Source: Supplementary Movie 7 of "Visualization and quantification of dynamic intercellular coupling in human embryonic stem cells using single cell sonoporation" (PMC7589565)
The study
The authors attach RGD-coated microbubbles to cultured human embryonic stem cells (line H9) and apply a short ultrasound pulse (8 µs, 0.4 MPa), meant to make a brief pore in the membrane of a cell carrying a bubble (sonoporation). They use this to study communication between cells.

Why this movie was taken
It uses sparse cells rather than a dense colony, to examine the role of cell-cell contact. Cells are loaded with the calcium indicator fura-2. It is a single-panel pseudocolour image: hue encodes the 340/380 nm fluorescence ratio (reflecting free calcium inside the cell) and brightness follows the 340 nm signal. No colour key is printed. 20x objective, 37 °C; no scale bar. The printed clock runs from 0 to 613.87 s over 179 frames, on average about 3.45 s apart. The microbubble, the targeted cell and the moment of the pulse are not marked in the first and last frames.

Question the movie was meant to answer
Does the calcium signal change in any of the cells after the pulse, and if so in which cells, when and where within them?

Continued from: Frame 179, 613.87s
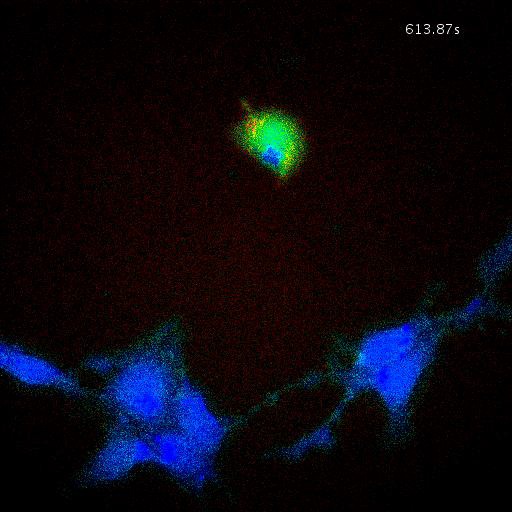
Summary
Resting stem cells keep cytosolic calcium low by pumping it out and into stores. A membrane pore lets calcium run in until resealing and pumping restore the balance. For the first 300 s the fura-2 ratio stayed low in all cells; the only slow change was a higher-ratio margin of the small group that shrank as it withdrew. The printed mark places the pulse at 300.04 s. By 303.49 s only the lone cell responded: its ratio rose along its thin process and adjoining flank, swept the body by about 310 s and finished spreading near 317 s. Store release may have added to entry. The ratio dipped from about 331 s and dropped sharply in the mid-body by 338 s, with the whole rim lagging, then slowed after about 350 s. It stayed intermediate, crept upward from about 430 s and nearly levelled off by 613.87 s. The pore therefore probably resealed largely but not completely, or injury weakened the pumps. The cell largely kept its body outline but lost most of its process. The cluster, spindle-shaped neighbour and small group, none visibly touching it, stayed at rest.

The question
Calcium changes in one cell only, the lone cell with the long process. Frames at 300.04, 303.49, 306.94 and 310.38 s show the rise starting in or near the process and moving through the body, with a compact core staying low. Frames from 334 to 376 s show partial recovery, and 379.36 to 613.87 s show a lasting raised level. The separated cells show no sustained rise through 613.87 s, although the lone cell's first small rise was easily detected. The movie answers which cell, when and where clearly within its 3.45 s sampling, but the role of contact only partly: it has no touching neighbour and no test of gap junctions or ATP. A second sparse-cell trial from the same study (Supplementary Movie 8) agrees: only the target responds, while a cell whose end lies close to it stays at rest.

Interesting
1. The porated cell settles at raised calcium instead of returning to rest. This could mean a residual leak, store-operated entry or weakened pumps. The plateau is clear; its cause is uncertain. Dye loss could exaggerate it in the rim, but the mid-body keeps its dye signal. Removing external calcium, blocking store-operated channels, or adding propidium iodide after the pulse would separate these.

2. The cell loses most of its process, where the rise began. The far part fades in place, as if draining dye, while the near part visibly pulls back and straightens into a stub. The pore may lie there, and calcium-activated proteases may have dismantled the process. I am confident of the fading and of the stub's shortening, not of the cause. A membrane label, bubble imaging and calpain inhibition would test this.

3. A low-ratio core persists through the calcium flood, and it was the lowest-ratio part of the body beforehand. Dye trapped in organelles is likelier than a nucleus shielded from calcium, with moderate confidence; the rounded mid-body, which rises and falls as a unit, is a better candidate for the nucleus. Nuclear and organelle stains, and repeating with injected fura-2 salt, which should reduce trapping, would decide.

